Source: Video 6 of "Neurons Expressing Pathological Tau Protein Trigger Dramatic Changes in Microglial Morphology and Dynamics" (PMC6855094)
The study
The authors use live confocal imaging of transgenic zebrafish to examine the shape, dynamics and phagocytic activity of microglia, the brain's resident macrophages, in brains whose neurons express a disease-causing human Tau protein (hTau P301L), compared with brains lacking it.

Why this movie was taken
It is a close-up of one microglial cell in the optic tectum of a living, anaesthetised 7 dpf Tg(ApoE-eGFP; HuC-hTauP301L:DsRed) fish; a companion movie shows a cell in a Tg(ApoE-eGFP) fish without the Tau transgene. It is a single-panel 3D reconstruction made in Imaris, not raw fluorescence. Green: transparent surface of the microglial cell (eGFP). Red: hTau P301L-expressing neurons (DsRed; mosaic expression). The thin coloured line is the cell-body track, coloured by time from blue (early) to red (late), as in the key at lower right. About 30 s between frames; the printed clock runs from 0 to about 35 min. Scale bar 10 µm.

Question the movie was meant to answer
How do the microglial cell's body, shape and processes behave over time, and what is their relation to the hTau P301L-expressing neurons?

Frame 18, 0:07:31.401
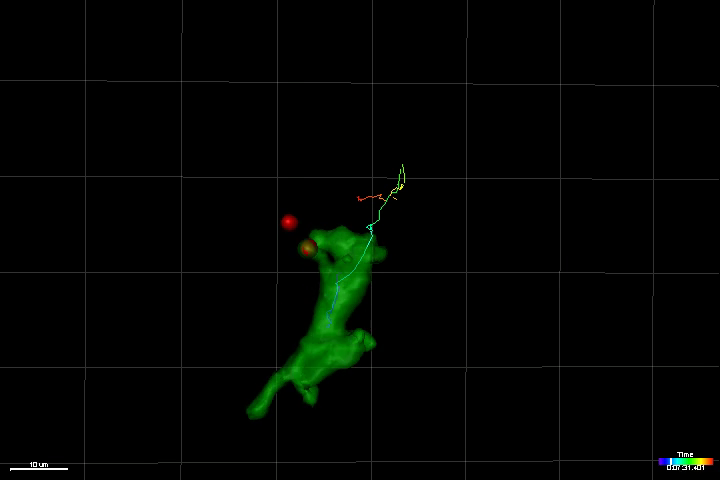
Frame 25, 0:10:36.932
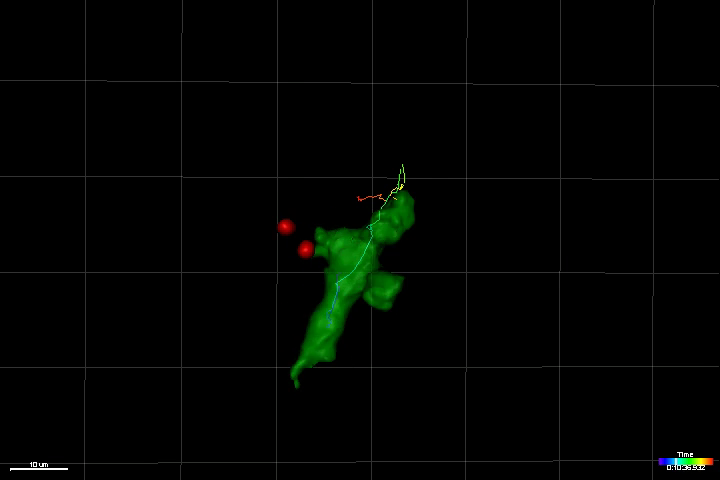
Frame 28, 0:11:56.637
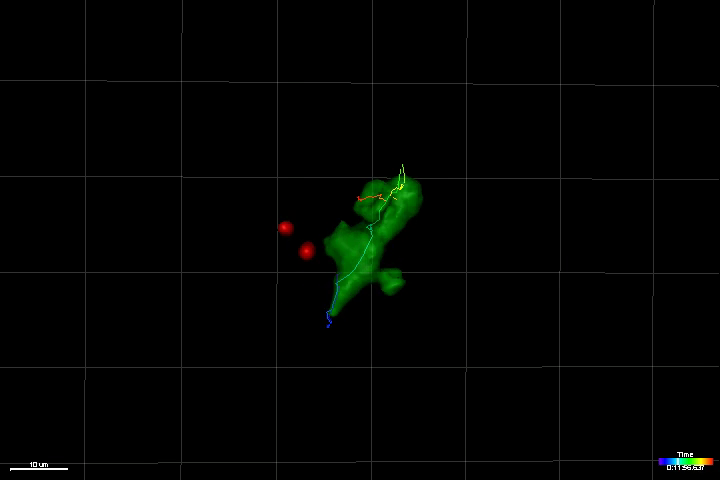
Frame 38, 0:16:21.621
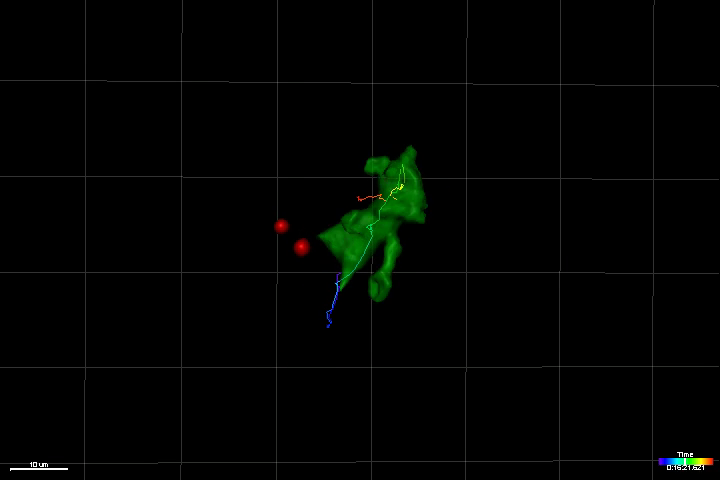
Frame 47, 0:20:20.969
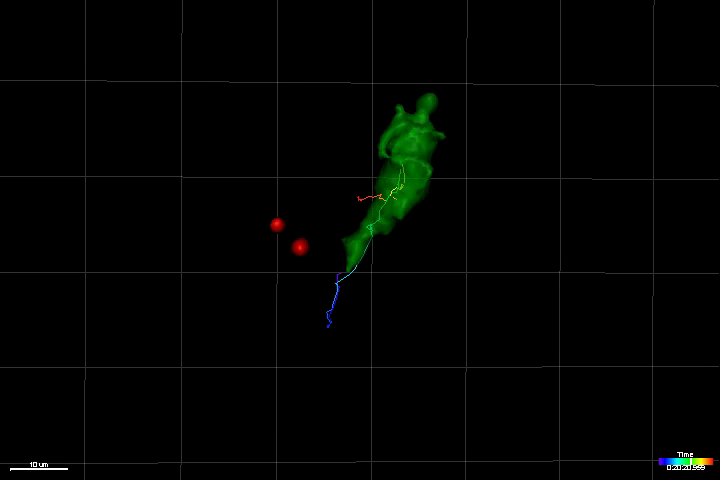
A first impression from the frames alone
An all-or-none concentric microglial shell covers a whole neuron while the visible arm touches only one side. Seen: around 7:31-9:44 the nearer neuron, and from 29:12 the farther one, are tinted over essentially their whole outline although the visible arm often reaches only one edge. Other apparent contacts, near 13:42 and 27:52, produce no tint. Two inferences compete. A cup thinner than the rendering resolves may spread around the neuron, so shell and shell-less contacts would be different kinds of engagement. Alternatively, DsRed signal in the eGFP channel may yield a surface that is joined to the cell only when the two meet in depth. The choice determines whether the early event was an aborted cup.

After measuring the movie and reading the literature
Switching green coat on neurons: likely drawing artefact
In this computer-drawn movie a green coat appears and disappears around two red neurons in single frames; for one neuron the flicker looks like the software dropping and re-adding pieces of the cell, and for the other the movie cannot tell that from a real, brief wrapping by the microglial cell.

Limits first. Only raw stacks, a DsRed-only fish or a re-segmentation could settle this, and none is available. A test of my own reading came out mixed.

A microglial cell in a living zebrafish brain repeatedly approaches two small round Tau-expressing neurons. In the reconstruction each is sometimes coated in green, as if swallowed. Is the coat microglial membrane?

The coat is there and behaves like a switch. The nearer neuron is bare through frame 16, coated in frames 17-24 and bare at 25; the farther is coated at 65, bare at 66 and coated again from 67. None of these five changes is graded. The margin is mostly 0.2-0.5 um, finer than confocal imaging resolves, and patchy in two frames. Touching without a coat is also real in projection: 12 neuron-frames, all of the nearer neuron, including a half-cup at frame 33.

For the farther neuron the switching looks like a drawing effect. At frame 66 a large lobe of the arm vanishes with the coat, and at 67 both return; with the coats excluded, these are among the largest changes in the movie. Cell pieces and coat seem to be shown only while joined to the tracked cell. That is inferred, not shown.

For the nearer neuron the same test fails. Its coat comes and goes at frames 17 and 25 while the rest of the cell changes no more than usual. Large jumps are also common without any switch (9 of 12 intervals). I therefore narrow the claim: artefact is likely for the late flicker (0.75) and only the better guess for the early episode (0.55).

Green also exists at such neurons without an arm. In Video 3, three of three usable red bodies hold steady extra green, one of them before, during and after an arm touches it; simulated compression is too small to explain it. Their green-to-red ratio varies, so this may be DsRed leakage or a thin eGFP wrap by another cell.

A real, fast cup remains possible. Zebrafish microglia abort about 40% of cups (PMC9674339), and the farther neuron shifts by about 1.2 um late on. One earlier argument, the farther neuron's teardrop shape at frame 66, is withdrawn because that shape is within its usual range.

The paper uses the movie for mobility. Its still at 28' hides the farther neuron without comment; Fig. 1 and the Methods do not settle the matter.

The first reader's observation is confirmed. Of the two readings offered, artefact is better supported for one neuron, and for the other the choice stays open. The early event should not be counted as an aborted cup.

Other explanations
A. Real sub-resolution phagocytic cup, opening and closing within one frame: about 0.2 for the farther flicker, 0.35 for the nearer episode. For: no co-jump at frames 17 and 25; green broadly encloses the nearer neuron in frames 22-23; patchy shell; aborted cups are common in zebrafish microglia; the farther neuron shifts about 7 px (1.2 um) by frames 71-72, so late engagement is likely. Against: 0 of 5 switches show a graded opening or closing; the closed ball on a thin stalk in frame 67; loss of shell and lobe together at 66. 
B. Green at the neuron is real eGFP of another glial cell, joined on contact. A sub-case of the best reading that I cannot separate from DsRed crosstalk. For: non-fixed ratio in Video 3; a ring-shaped object appears on the far side at frame 75 (220 to 1835 px; 91st-95th percentile jump). 
C. Transparency of an arm lying in front: below 0.05; the margin extends past the neuron's free side. 
D. Loss of DsRed: rejected; red recovers at once.

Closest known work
PMC9674339 (passages opened), nearest: zebrafish microglia start about 10 cups per hour; almost 60% close, about 40% abort. Same: a transient neuron-directed cup, if rival A holds. Different: membrane reporter, light-sheet, visible cups, no Tau. Left as new: at most one possible aborted cup on a hTau neuron, unproven. It cites Mazaheri 2014, which I did not find in one search and did not open. 
PMC10820749 (passages opened): retinal Muller glia wrap dying cells and pass them to microglia; precedent for sub-case B. 
PMC2678115 (passages opened): engineered DsRed variants; does not settle crosstalk here. 
PMC4553390 (not opened): spinal neuron engulfment.

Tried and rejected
Withdrawn after checking: the farther neuron's teardrop shape at frame 66 as evidence of an undrawn arm. Its eccentricity of 0.68 is within the range of its other untinted frames (n = 61, median 0.53, 95th percentile 0.79; several of the highest values come from early, faint masks). Also narrowed: Video 5 as a jump control, because that cell barely moves. 
Rejected: transparency overlap; DsRed fading; chroma compression as the source of Video 3 green; fixed-fraction bleed-through. 
Not used: Video 3 body A (green drifts 3 to 36 and a bright cell comes near), E (0.46 ratio, next to bright microglia), F (dim, faded) and the arrowed neuron (tracker jumped to the arrow); Video 4 (acridine orange in the green channel). Shell radii in frames 22-23 and from 75 are swamped by arm or ring.

